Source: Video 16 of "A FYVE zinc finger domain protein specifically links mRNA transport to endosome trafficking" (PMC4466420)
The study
The authors work with hyphae of the corn smut fungus Ustilago maydis and ask how messenger RNAs and the proteins bound to them are connected to membranes during transport inside these long cells. One protein they study is Upa1, whose gene they delete in some strains.

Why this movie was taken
It is the reference recording, with the upa1 gene intact, for comparison with a strain lacking upa1. The strain is AB33rrm4-Gfp, in which the RNA-binding protein Rrm4 is fused to the green fluorescent protein Gfp. Hyphal growth is induced by changing the nitrogen source, usually 6-9 h before imaging. There is one panel, in a single fluorescence channel shown inverted, so darker means more Rrm4-Gfp. No drug treatment is mentioned. Exposure is 150 ms per frame, 150 frames; the printed clock is in seconds and runs from 0 to 22.35. Scale bar 10 µm. The frames do not label which end of the hypha is the growing tip.

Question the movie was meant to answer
How is Rrm4-Gfp distributed in a hypha with upa1 intact, and how does its signal behave over time?

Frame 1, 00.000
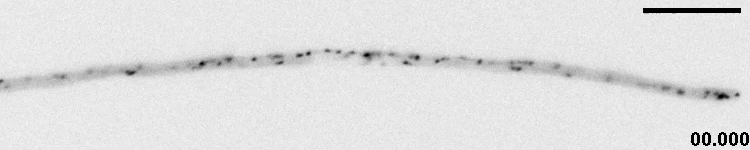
The hypha of *U. maydis* is a long, highly polarised cell that grows at its tip, so it must carry cargo over distances that diffusion covers too slowly. From other work, Rrm4 binds many mRNAs and rides with them on early endosomes. Kinesin-3 and dynein pull these endosomes in opposite directions along microtubules, spreading mRNAs and probably allowing translation on the way. Rrm4 has no obvious membrane anchor, so something must link it to the endosome. Upa1 is a candidate, and this upa1-intact strain sets the baseline: if Upa1 is that link, deleting it should leave Rrm4-Gfp less punctate or less mobile.

At the start, the hypha holds much of its Rrm4-Gfp in discrete puncta scattered along the roughly 75 µm in view, above a weaker cytoplasmic haze that is probably unbound protein plus some cell autofluorescence. The puncta differ in intensity, as expected if carriers hold different amounts of Rrm4 or lie close together. Several crowd near the one hyphal end in view, which could be the growing tip or the rear. Some puncta in the close-up are stretched along the hypha, which could mean movement during the 150 ms exposure or unresolved neighbours. One frame cannot show which puncta are travelling.

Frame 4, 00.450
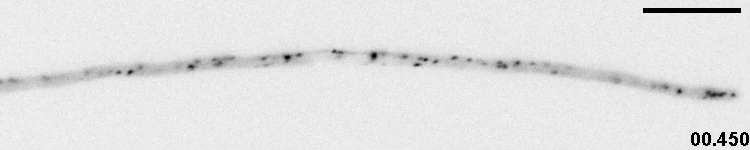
Within half a second, Rrm4-Gfp carriers travel both ways along the hypha, as expected for motor-driven transport. Near mid-hypha, two neighbouring puncta run away from the visible end, covering about 0.9-1.2 µm at 2-3 µm/s. Another punctum heads toward that end at about 1.5 µm/s and closes on an oncoming one until they lie side by side; whether they touch or simply pass is unclear. Steady, opposite displacements rule out drift of the whole cell and are hard to explain by diffusion or bulk cytoplasmic flow.

Not every carrier moves: an elongated punctum far from the visible end resolves into two as one departs and its partner stays, supporting unresolved neighbours there. A punctum just behind the visible end also barely moves, and the terminal cluster persists while its puncta rearrange. Paused carriers may be awaiting motors or microtubule capture. Direction alone cannot identify the motor, because other work shows mixed microtubule polarity in parts of these hyphae.

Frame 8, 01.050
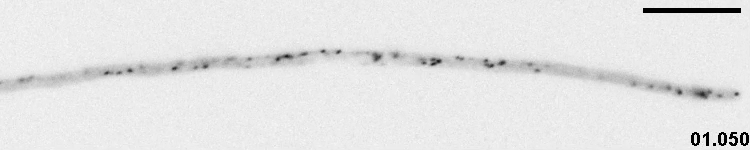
Motors keep exchanging Rrm4-Gfp carriers between the visible end and the rest of the hypha, so the terminal cluster is a dynamic pool rather than a fixed aggregate. The cluster first draws together, then shifts as a group about 0.5-1 µm away from the end and loosens. Beyond it, two puncta come side by side and separate: one moves to the extreme end while a fainter one heads inward at about 1-2 µm/s. Whether they passed or one turned back is unclear. In other work, dynein gathers at hyphal tips and collects arriving endosomes for the return trip; that could happen here, but no reversal is resolved.

Along the hypha, several carriers sustain runs of 1-2 µm at about 2-3 µm/s. A faint punctum crosses the sparse stretch toward the visible end, while another beyond that stretch recedes from it. The punctum just behind the cluster stays put throughout, probably tethered or disengaged from its motors, since active carriers move close by.

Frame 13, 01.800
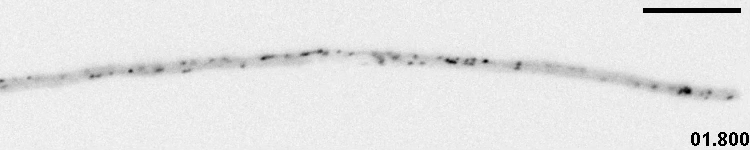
Motors now drive neighbouring Rrm4-Gfp carriers towards each other as two opposing groups. Between mid-hypha and the sparse stretch, one tight group runs about 1.5 µm toward the visible end at about 2 µm/s. Several carriers on the other side run away from that end at about 1.7-2.5 µm/s, so the gap between the groups shrinks from nearly 5 µm to under 2 µm. A faint punctum between them barely moves, an internal control showing motor transport rather than streaming. Shared travel could reflect a common microtubule track or chance bunching; the frames do not separate these.

Near the visible end, the cluster draws into a compact, intense spot that shifts roughly 1.7 µm inward. From about 1.5 s it overlaps the punctum that had stayed put ahead of it; whether it passes that carrier or sets off with it is not yet visible. Two weak puncta that it uncovers, about 3 µm from the end, do not move. The punctum at the extreme end waits about half a second, then starts inward, the first likely reversal. In other work, dynein drives such returns from hyphal tips, but this does not prove the end is the growing tip.

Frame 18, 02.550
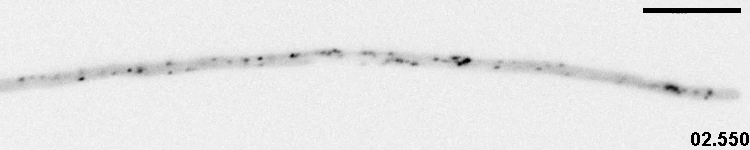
Inward motors now empty the visible end of Rrm4-Gfp carriers. The punctum that had waited at the extremity keeps travelling inward, about 2 µm at roughly 2.5-3 µm/s, until it cannot be told apart from one of the two immobile puncta. Its sustained run strengthens the case for a reversal at this end. The intense cluster travels the same way, about 1.5 µm, and stretches along the hypha as it goes. Its members probably move at slightly different speeds, as expected for neighbouring endosomes rather than one rigid aggregate. The long-stationary punctum it had overlapped leaves no distinct signal at its old site, so it has probably resumed transport along with the cluster. The immobile pair rules out whole-cell drift.

Nearer mid-hypha, the opposing groups have met and pack into one dense patch, but the frames do not resolve whether carriers pass, stall or touch there. Another punctum approaches the patch from the end side at about 2.5 µm/s while fainter ones cross in both directions behind it. Beyond mid-hypha, a stretched signal briefly resolves into a file of puncta, consistent with several carriers sharing a microtubule track or bundle.

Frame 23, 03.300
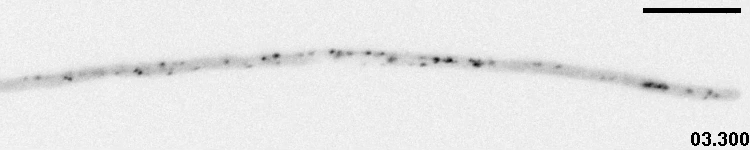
Rrm4-Gfp carriers now separate after meeting, so the dense patch near mid-hypha was a traffic crossing rather than lasting fusion. The patch spreads into a file of puncta within about half a second, then splits into two groups roughly 2 µm apart. This is what opposing groups passing on neighbouring tracks would produce, though individual carriers cannot be followed through, so some may have reversed.

The intense cluster keeps moving inward, about 1.8 µm at 2.4 µm/s, and lengthens until several peaks show. That supports a convoy of individually driven carriers, perhaps sharing a microtubule bundle.

Transport to the visible end has not stopped. A faint punctum moves outward into the immobile pair just as the carrier returning from the extremity reaches it from the other side. By 2.85 s a punctum leaves inward at about 3 µm/s, and by 3.3 s another stands beyond the pair. Both tracks run on almost in line through the pair, so passing is simplest and the returning carrier probably kept going inward; two simultaneous reversals would look the same. Further back, one carrier closes on a slower, oncoming neighbour at 2.4 µm/s, while others barely move, again showing carrier-specific motor engagement.

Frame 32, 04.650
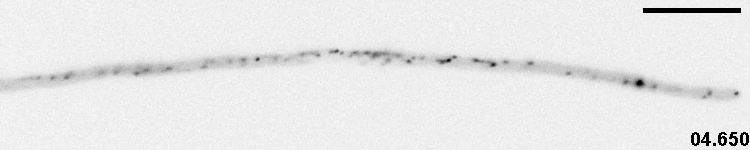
Motors re-bunch the Rrm4-Gfp convoy as it heads inward. Its leading members nearly stall for about 0.3 s while those behind catch up, so several peaks merge into one intense spot, with a faint carrier pulling about 1.4 µm ahead. The spot travels at about 1.4 µm/s, slower than the 2.4 µm/s of the last interval, while a small punctum behind it gains ground at about 2.5 µm/s. Slowing could reflect opposing motors, microtubule obstacles or crowding. The cluster's earlier loosening suggests overlapping carriers rather than fusion, though this spot could still hold tethered endosomes.

The visible end is resupplied as the convoy leaves. One punctum runs outward at about 2.5 µm/s, reaches the extremity and waits there about half a second, as the earlier returning punctum did, while its neighbours further back barely move. Repeated arrival and pausing fits a turnaround site, but no reversal follows yet. Near mid-hypha, carriers string out into a longer file, consistent with continued passing traffic.

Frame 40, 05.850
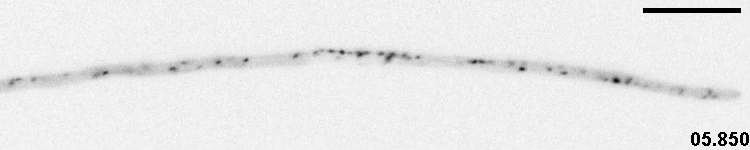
A second carrier leaves the visible end, strengthening the case for a turnaround site. The Rrm4-Gfp punctum waiting at the extremity stays until about 5.1 s, then runs inward roughly 2 µm at 2.5-3 µm/s, leaving the end without a distinct punctum. Arrival, pause and return fit a switch from one motor to its opposite, probably kinesin-3 to dynein if this is the growing tip.

The convoy picks up again to about 2 µm/s and divides: its intense front separates by about 1.2 µm from a weaker, elongated rear, probably lagging members joined by the small follower. This confirms that the compact spot held separable carriers.

Nearer mid-hypha, two puncta run toward the visible end at 2.5-3 µm/s, and one appears to pass an inward carrier. Farther back, a long-paused punctum starts away from the end at about 2.3 µm/s after 5.4 s, so pausing there was reversible, as expected if motors re-engage.

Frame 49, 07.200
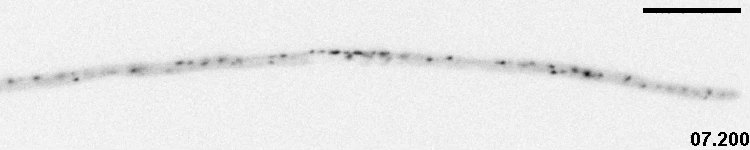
Rrm4-Gfp carriers moving in opposite directions meet and then separate, so close contact between them does not end transport. Between mid-hypha and the convoy, two puncta coincide at about 6.0 s, then part in opposite directions at roughly 2.1-2.3 µm/s and end about 5 µm apart. Both keep their earlier speed and line, so passing is the simplest reading, though both reversing would look the same.

The convoy's intense front holds about 2.2 µm/s inward for 3 µm despite oncoming traffic. A punctum heading toward the visible end at about 3 µm/s overlaps it by 6.9 s. At 7.2 s a punctum lies behind the front, close to where unbroken travel would put the oncoming one, so it has probably passed. Separate microtubules, or room on one bundle, would allow this. Meanwhile a carrier at the convoy's rear stays where it was and is left about 4 µm behind, so it is not firmly tethered to the front.

At mid-hypha, carriers bunch for about half a second, then spread into a file. The immobile pair near the visible end stays put, and none is seen reaching the extremity, so its turnaround gains no new support here.

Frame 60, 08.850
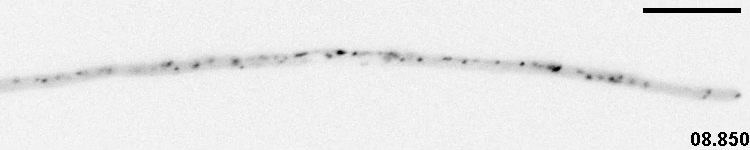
Two-way traffic passes through the Rrm4-Gfp convoy, the clearest evidence so far that carriers pass rather than bounce back. Two outbound puncta travel side by side on opposite flanks of the hypha and meet the inbound convoy at about 7.8 s. The one on the lower flank stays distinguishable, slips past the intense front and continues a further 2 µm or so toward the visible end, averaging roughly 2.2 µm/s over the interval. The other is lost in the convoy's signal; a fainter punctum that emerges just ahead of the first could be it. Separate microtubules on the two sides would explain this, but none are labelled.

The convoy runs inward at about 2.5 µm/s until 8.1 s, slows to around 1 µm/s as it compacts, then elongates again inward. Overlapping carriers probably contribute to its intensity; crowding or opposing motors may slow it. A faint punctum leaving its rear moves outward, so a passer or reversing member is possible.

Two faint outbound puncta reach the extremity, at about 7.8 and 8.3 s, and signal remains there: the end is resupplied, but no return follows yet.

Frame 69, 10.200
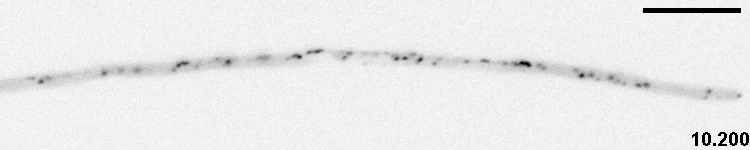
A pausing Rrm4-Gfp carrier is overtaken by the convoy while another turns back, showing that motor engagement differs between carriers in the same stretch of hypha. After its earlier slowdown, the convoy's intense front recovers to about 2.3 µm/s and runs roughly 3 µm inward. A punctum ahead hardly moves until the front reaches it, and by 10.2 s the two overlap. Whether the front passes, stalls or picks it up is not yet visible.

The lower-flank carrier that had slipped past the convoy stops at about 9.1 s and drifts back inward, nearly 1 µm by 10.2 s. It stays intense and separate throughout, so this reversal can be followed directly, and it happens far from the end. In other work, endosomes turn by hopping between oppositely oriented microtubules or by binding dynein (PMC4148197); either would fit.

At the convoy's rear, a faint pair separates at about 9.6 s. One member follows inward at about 2.3 µm/s while the other heads toward the visible end at nearly 3 µm/s, most simply an outbound carrier that crossed the convoy.

At mid-hypha, an intense spot breaks into a file within 0.5 s, again indicating bunching. Signal at the extremity has now stayed for more than 2 s, far longer than the earlier pauses.

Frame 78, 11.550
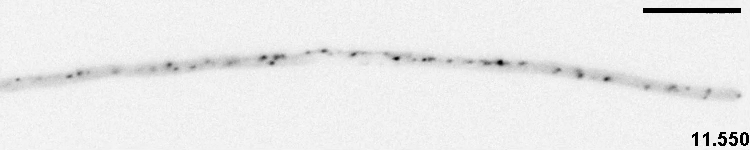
Opposing Rrm4-Gfp carriers again pass one another within the convoy, and each stream keeps its speed. An outbound punctum approaches from ahead at about 2.7 µm/s and meets a weak leading member near 10.8 s. It then disappears into the intense spot, which is most compact at 11.1 s. An outbound punctum emerges behind by 11.4-11.55 s, where unbroken travel would place it. Passing therefore explains this better than reversal, and overlap probably contributed to the transient compaction.

The convoy still averages 1.8-1.9 µm/s inward, with the leader about 1.3 µm in front. No punctum is left at the site of the previously paused carrier, so it probably resumed transport, but overlap hides its identity and co-transport remains unproven.

Nearer the visible end, another carrier runs about 2.7 µm outward at 2 µm/s, resupplying the sparse stretch. The punctum at the extremity has now stayed more than 3.5 s, so waiting times there vary widely.

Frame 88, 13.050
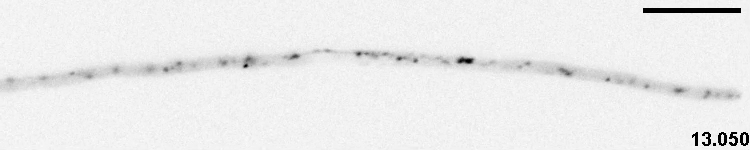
Motors speed up the Rrm4-Gfp convoy's intense front until it catches a slower leading member. The front advances at about 1.6 µm/s at first, then at 2.0-2.5 µm/s, while the leader averages about 1.7 µm/s. Their gap shrinks from about 1.4 to 0.7 µm and their signals join into a two-peaked spot. Each carrier thus keeps its own pace within the shared convoy, although an oncoming carrier, which reaches the leader at about 12.9 s, also contributes to the overlap.

The outbound punctum that emerged behind the convoy continues toward the visible end for nearly 4 µm at about 2.6 µm/s. This sustained run supports passing over bouncing back.

Near mid-hypha, an inward carrier runs about 2.5 µm at 1.7 µm/s and others clear the narrow bend, where a vacuole might be restricting cytoplasm.

At the extremity, the long wait of about 4 s ends: from about 12.1 s the punctum creeps inward, roughly 0.6 µm at 1 µm/s, as a return would begin. It then meets outbound puncta arriving at 2-3 µm/s and its identity is lost, so how far it travels is unknown.

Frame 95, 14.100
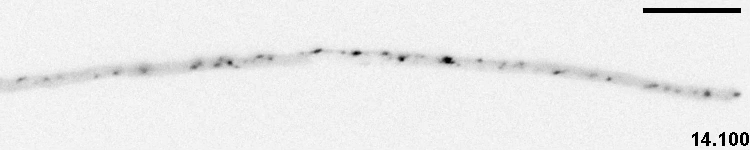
An oncoming Rrm4-Gfp carrier leaves the convoy as its own members bunch, so overlap explains part of its last compaction. The convoy's two peaks merge into one compact spot while it travels about 1.8 µm inward, averaging 1.7 µm/s. A faint punctum separates from its rear by 13.5 s and runs outward at about 1.7 µm/s, in line with the carrier that had met the convoy's leader shortly before, so passing is the simplest reading. A second, fainter one trails it from about 13.95 s and could be another passer, a lagging member or a reversing one.

The narrow bend still admits traffic. A carrier runs about 2.7 µm toward the visible end at roughly 2.5 µm/s and enters the bend, slowing slightly there, which could mean crowding or a curved track. Farther back, a punctum on the lower flank moves the opposite way at about 1.6 µm/s.

Outbound carriers now pile up at the extremity. At least two arrive between about 13.1 and 13.7 s and merge into one punctum clearly more intense than the one that had waited there. Arrival outpaces departure, as expected where carriers must stop and change direction before leaving.

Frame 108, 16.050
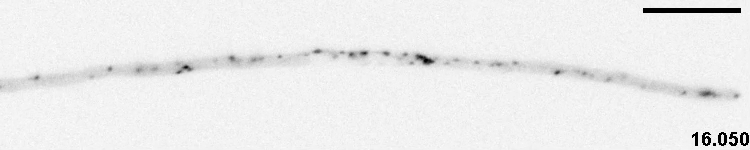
A turnaround now launches carriers from the visible end, while oncoming Rrm4-Gfp traffic meets the slowing convoy again. The intense punctum that had just formed at the extremity leaves from about 14.2 s and moves inward roughly 2 µm at only 1.2 µm/s. Outbound carriers arrive from the other side, and both streams converge on the immobile pair about 3 µm from the end, rebuilding a terminal pool from carriers of both directions. Another outbound punctum replaces it at the extremity by 15.6 s.

The convoy's intense front runs inward at about 1.2-1.5 µm/s, then barely advances after 15.75 s. A lower-flank punctum ahead of it hardly moves until about 14.7 s, then runs outward at 1.7-2.3 µm/s and reaches the convoy by 15.75 s. The convoy then stretches obliquely across the hypha, as expected if carriers on different tracks overlap; passage is not yet visible. Behind the front, a straggler separates by 14.7 s, pauses, then heads inward from about 15.2 s at up to 2.3 µm/s and closes on the convoy, as if its motors had re-engaged.

Beyond mid-hypha, another intense carrier runs about 4.5 µm away from the visible end at 2.3 µm/s, joining slower lower-flank puncta.

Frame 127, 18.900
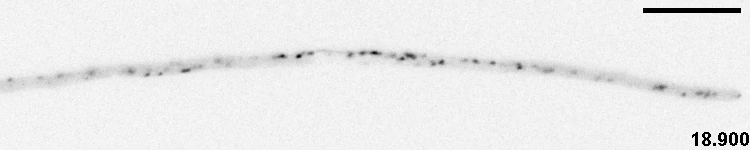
Motors now break up the Rrm4-Gfp convoy, which had travelled mostly as one spot since early in the movie. Its intense front almost stalls, advancing only about 0.5 µm from 16.5 to 17.4 s as it opens into several peaks, then disperses into weaker puncta. Outbound puncta leave its rear at about 16.3 and 16.9 s and run toward the visible end at 2.2-2.5 µm/s; the first lies in line with the carrier that had met the convoy from ahead, so it has probably passed through. From about 17 s, other members run inward at about 2 µm/s. This piecemeal separation argues strongly against a fused compartment. Release of dynein or capture by different tracks could end such bunching, but neither is visible.

The rebuilt terminal pool launches a run: an intense punctum leaves it inward from about 16.9 s and covers roughly 4 µm at 2.2 µm/s. Behind it, the punctum at the extremity turns inward at about 16.4 s after less than a second's wait and reaches the immobile pair by 18.3-18.6 s. New departures thus begin as the older convoy dissolves.

Carriers linger at the narrow bend until about 17.4 s and then clear it, so any obstruction there is temporary.

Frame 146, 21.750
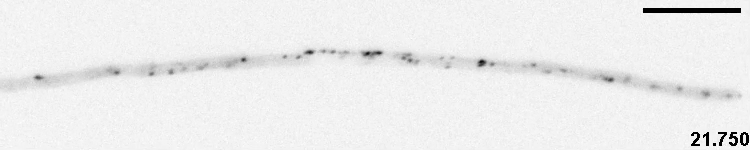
Motors carry the newly departed Rrm4-Gfp carrier deep into the hypha, so the terminal pool launches successive inward runs. The intense punctum, first slowing to 1-1.5 µm/s, speeds up to about 2 µm/s and covers roughly 5 µm in all. Behind it, the carrier that had returned from the extremity leaves the immobile pair inward, and the pool loosens into a spaced file of weaker puncta. From about 19.8 s another punctum near the extremity turns inward. Staggered departures of separately driven carriers would produce this spacing.

At the narrow bend, traffic resumes after it had nearly emptied. Carriers enter from both sides from about 19.8 s and overlap in one compact spot at about 21.0-21.3 s. The spot then opens again, with an intense member moving away from the visible end at about 2 µm/s, while fainter ones string out on the other side. The approach and departure tracks line up, so passing is likely. The thin strip of cytoplasm here forces opposing carriers close together without blocking them.

Roughly 6-7 µm nearer the visible end than the site where the old convoy dispersed, an inward group meets an outbound file and forms a new intense spot by 21.75 s, so bunching recurs. In this upa1-intact hypha, Rrm4-Gfp stays punctate and mobile throughout.

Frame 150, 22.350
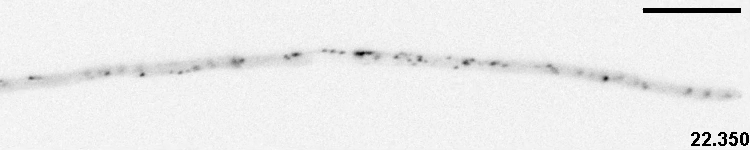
Opposing Rrm4-Gfp carriers pass through the narrow bend as an orderly exchange. An intense carrier runs away from the visible end at about 2.3 µm/s. A weaker punctum emerges behind it by 21.9 s and joins an evenly spaced file heading the other way at 1.5-2.3 µm/s. Their signals separate cleanly, so passing is likely, and the bend's thin cytoplasm still carries traffic both ways. Just inward of the bend, one punctum stays put while another closes on it at about 1.6 µm/s, again showing carrier-specific motor engagement.

The newly gathered spot closer to the visible end has already split. Its parts move in opposite directions at over 2 µm/s and end nearly 3 µm apart, so it too was transient overlap. The carrier that left the terminal pool stalls after 22.05 s, while another heads outward behind it.

With upa1 intact, Rrm4-Gfp thus stays mostly on bidirectional carriers over 22 s. Only the deletion strain can show whether Upa1 is required.

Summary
Hyphae of *U. maydis* rely on motors to distribute cargo along a cell too long for diffusion. From other work, Rrm4 carries mRNAs on early endosomes driven by kinesin-3 and dynein (PMC4148197); here only Rrm4-Gfp is visible. Its puncta travel both ways, mostly at 1.5-3 µm/s, while neighbours pause and one pair about 3 µm from the visible end never moves, which excludes whole-cell drift and bulk flow.

At 0 s, carriers crowd near the visible end. From about 0.5 s the cluster moves inward and by 1.8 s is a compact convoy, covering about 23 µm between 2.55 and 14.1 s. It repeatedly bunches and loosens, overlaps paused carriers, leaves a member behind (5.85-7.2 s), and oncoming carriers most likely pass through it (7.8-8.85, 10.8-11.55 and 12.9-13.5 s). It stalls around 16.5-17.4 s and disperses, so it was not one fused compartment.

Meanwhile the end is emptied and resupplied. Puncta wait there and then head inward (from about 1.5, 5.1, 12.1, 14.2 and 16.4 s). Returning and arriving carriers rebuild a terminal pool by 16 s, which launches another inward run from about 17 s. One carrier also reverses well inside the hypha (9.1-10.2 s). Opposing traffic is still crossing at 22.35 s.

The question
The movie answers this clearly for one hypha. With upa1 intact, Rrm4-Gfp is concentrated in discrete puncta of unequal intensity along the whole visible length, over a weaker cytoplasmic haze (00.000 and every later frame shown). The puncta move processively in both directions, pause, meet and separate, and the pattern persists to 22.350. The convoy's positions at 02.550, 08.850 and 14.100 show sustained inward transport; 0.45 and 7.2-8.85 s show opposing movement.

The movie does not answer whether Upa1 is needed, which requires the deletion strain imaged identically. It also does not identify the carriers as endosomes, show mRNA, or establish whether the visible end is the growing tip.

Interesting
Carriers travel as a convoy for over 10 s. They could share a microtubule bundle, be loosely tethered, or simply have left the terminal pool together. A member left behind speaks against firm tethering. I am confident of the grouping but unsure of its cause. Faster two-colour imaging with labelled microtubules, compared with simulations of independent carriers, would test this.

Waiting times at the extremity vary, from about half a second to about 4 s. Turnaround could be limited by dynein loading, by kinesin release, or by hopping to an oppositely oriented microtubule, and the reversal inside the hypha shows that the end is not required. I am confident that carriers arrive, pause and leave, less so of identity when several overlap there. Sparse photoactivation of Rrm4 with labelled dynein, in a hypha whose growing tip is identified, would test it.

At the narrow bend, something excludes Rrm4-Gfp over several micrometres and squeezes the cytoplasm into a thin strip, yet carriers cross it both ways. A vacuole or the nucleus could do this. The exclusion is clear, but its identity is a guess. Vacuole and nuclear markers plus labelled microtubules would settle it.

